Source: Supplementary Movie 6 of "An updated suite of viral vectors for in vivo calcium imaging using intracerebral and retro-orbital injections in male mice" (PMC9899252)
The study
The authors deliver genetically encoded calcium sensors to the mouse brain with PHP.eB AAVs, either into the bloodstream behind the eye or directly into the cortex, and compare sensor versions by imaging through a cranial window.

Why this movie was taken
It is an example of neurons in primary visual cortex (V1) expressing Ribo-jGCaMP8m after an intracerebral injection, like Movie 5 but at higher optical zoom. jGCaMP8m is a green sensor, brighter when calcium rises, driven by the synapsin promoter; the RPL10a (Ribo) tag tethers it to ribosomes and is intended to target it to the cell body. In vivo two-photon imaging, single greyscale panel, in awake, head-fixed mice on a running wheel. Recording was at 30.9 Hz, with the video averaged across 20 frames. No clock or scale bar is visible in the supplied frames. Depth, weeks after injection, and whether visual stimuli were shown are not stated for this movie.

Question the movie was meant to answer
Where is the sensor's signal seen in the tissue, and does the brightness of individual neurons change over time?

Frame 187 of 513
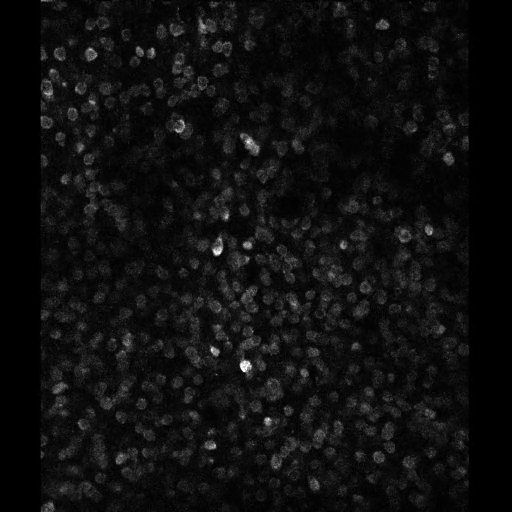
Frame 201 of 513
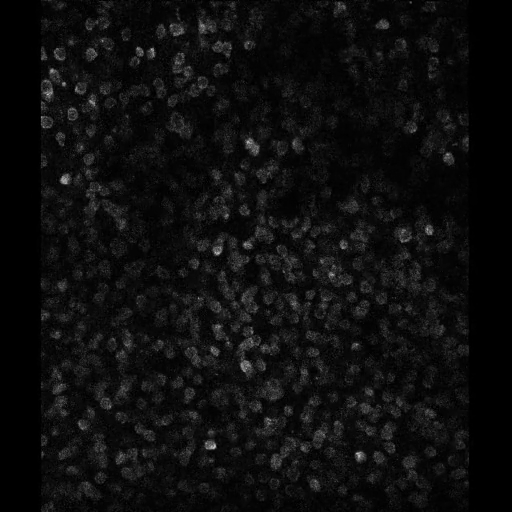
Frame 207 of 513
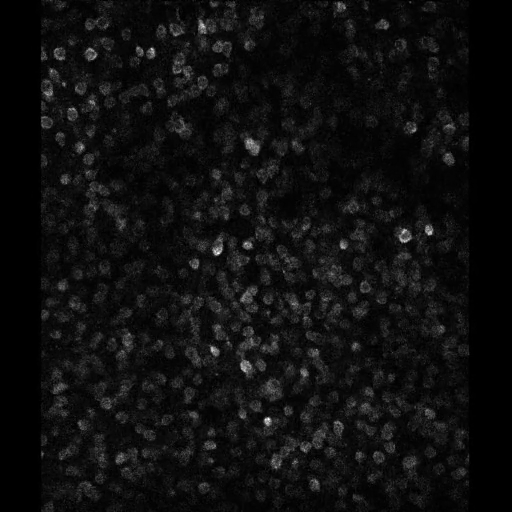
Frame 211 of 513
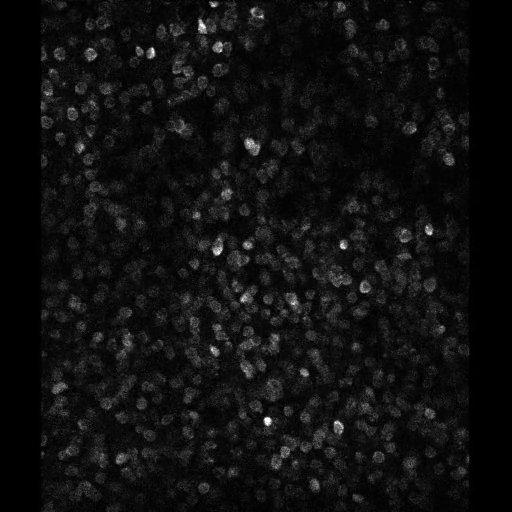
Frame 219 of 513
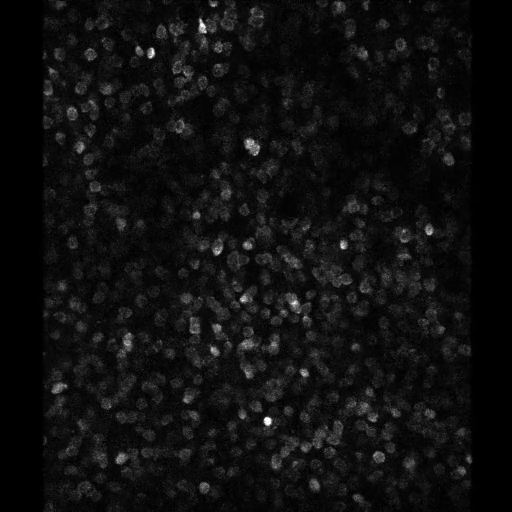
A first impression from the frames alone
Two distant neurons repeatedly become active together during one bounded epoch. Seen: both somata are clearly brighter in the same sampled frames, 147, 176, 211, 235 and 257. Both are weak at 191 and 201 and reduced at 219. They are comparatively quiet before about 132 and after about 293. The coupling is not perfect: the oval cell stays bright at 264 after the upper cell has faded, and the upper cell leads at 239. Earlier notes treated these as unrelated events with shared input or chance as possible causes. Inference: repeated matches make a single coincidence less likely and suggest a shared stimulus, assembly membership or common behavioural drive. The first matches (147, 176) come before the second change of depth, so focus cannot explain the whole series. The cells were picked out after looking at many, so chance is still possible.

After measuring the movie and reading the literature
Two distant brain cells repeatedly flash together
In one stretch of a mouse visual cortex movie, two well-separated neurons brighten together six times, only partly because the whole field is bursting, and in a second recording of the same two cells they match only as often as chance predicts.

Two tests come first because they limit the claim. No wheel or stimulus record exists, so the cause is untested. And in the one other recording where these cells can be found, the tight match did not repeat.

What is seen is solid. Two somata about 139 pixels apart are quiet for roughly 140 frames, then brighten together. All six events of the round cell between frames 140 and 275 match six of seven events of the oval cell within two frames. Local background stays flat, in-plane drift is at most 0.1 pixel, and three matches precede the plane change near 207. The upper cell does not lead; it fades more slowly. Over the whole movie six of eight and six of ten events match.

Is it more than the field's general rhythm? Partly. Other cells are more active than usual at these times (p=0.022), but clearly so at only three of the six. When every cell's events are redrawn from the population rate, 0.2 equally tight pairs appear, against three of 17,887 observed. This corrects my earlier estimate. Yet one surrogate field in five held such a pair, and this one was picked by eye; a split-half correlation test did not single it out. Residual correlation without the population trace is 0.55 over the movie and 0.38 within the epoch.

Movie 5 shows the same field at half the zoom. Both cells are again strongly population-coupled, but their correlation is 0.31, falling to 0.09 without the population, and two events match where 1.7 are expected (p=0.53). Shrinking Movie 6 to that zoom preserves the coupling, so resolution alone does not explain the loss. Reservations remain: Movie 5 is noisier, the oval cell touches a neighbour, its plane fits Movie 6's second plane better (0.82 against 0.74), and the largest events leave a hint of matching (p=0.064). Few strong pairs persist at all: 10 of 360.

The reading I keep, about 70% likely, is temporary shared drive, part field-wide and part limited to a subset. The subset is not well defined: no other cell follows all six events, one follows four, eight follow three, and partners predict poorly across halves. A stable exclusive assembly is not supported. Running, arousal and gratings remain open.

The paper does not report cell-to-cell timing. Transient ensembles in awake visual cortex are known (PMC8376248); what remains new is one example pair.

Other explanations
1) Global population burst alone, about 15%. For: p=0.022 population enrichment, high coupling of both cells. Against: only 3 of 6 matches at population-rich times; population-rate surrogates give too few tight pairs.
2) Stable exclusive assembly or private link, about 4%. For: 6 of 6 in-epoch A events. Against: Movie 5, 2 matches, p=0.53, residual r 0.09.
3) Grating response as sole cause, about 6%. For: V1, gratings used in the study. Against: gaps of 19, 12, 34, 24, 19 frames are irregular and stimuli were 3 s on, 8 s grey. No stimulus log and no stated timebase for the displayed frames, so not excluded.
4) Chance plus picking, about 5%. For: 5 of 25 population-rate surrogates contain an equally good pair; split-half test not significant. Against: p=0.00017 for the pair.
5) Focus, motion, background or codec, <1%: direct neighbours do not follow, matches span both planes.

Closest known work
Nearest: PMC8376248 (opened), awake mice on a wheel, layer 2/3 visual cortex, pairwise coactivity tested with circular shifts; spontaneous and evoked ensembles, some present in only one session. Same: distant cells co-active beyond chance, pairing that may be lost in another recording. Differs: 5 min sessions, six mice, wheel data, ensembles rather than one pair. Left as new: only this example pair and its non-repeat with Ribo-jGCaMP8m. PMC5030095 (passages opened): 28% of V1 excitatory cells locomotion-responsive in darkness, 47% with gratings; makes behavioural drive plausible, no pair test. PMC9197391, PMC11015011 (abstract openings only): ensembles as coactive groups. PMC6450901 (abstract opening only): population coupling differs between neurons, motor cortex.

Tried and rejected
Could not be run: alignment to wheel or stimulus, raw 30.9 Hz lag (no such data). Split-half correlation with circular shifts: came out against the pair, confounded by slow trends. Regression on many components: unstable, components absorb the cells' own events. Rejected from my first version: 'about 3 such pairs expected under population drive' (measured 0.2) and 'four of six at population peaks' (three of six). Positive control for Movie 5: Movie 6 shrunk to Movie 5 zoom and measured with the same code keeps r 0.70, residual 0.58 and 5 matches, and with added noise still r 0.63, so zoom alone does not hide the coupling. Against that: quiet-period spread in Movie 5 is larger (4.4 and 7.6, against 1.8 and 4.9), the two largest-event matches there are suggestive at the strictest threshold (2 matches, p=0.064), and one early window reaches r 0.50, residual 0.33. Smaller B outline: r 0.20-0.38. Same field not found in Movies 3, 4, 7 (template <=0.10).

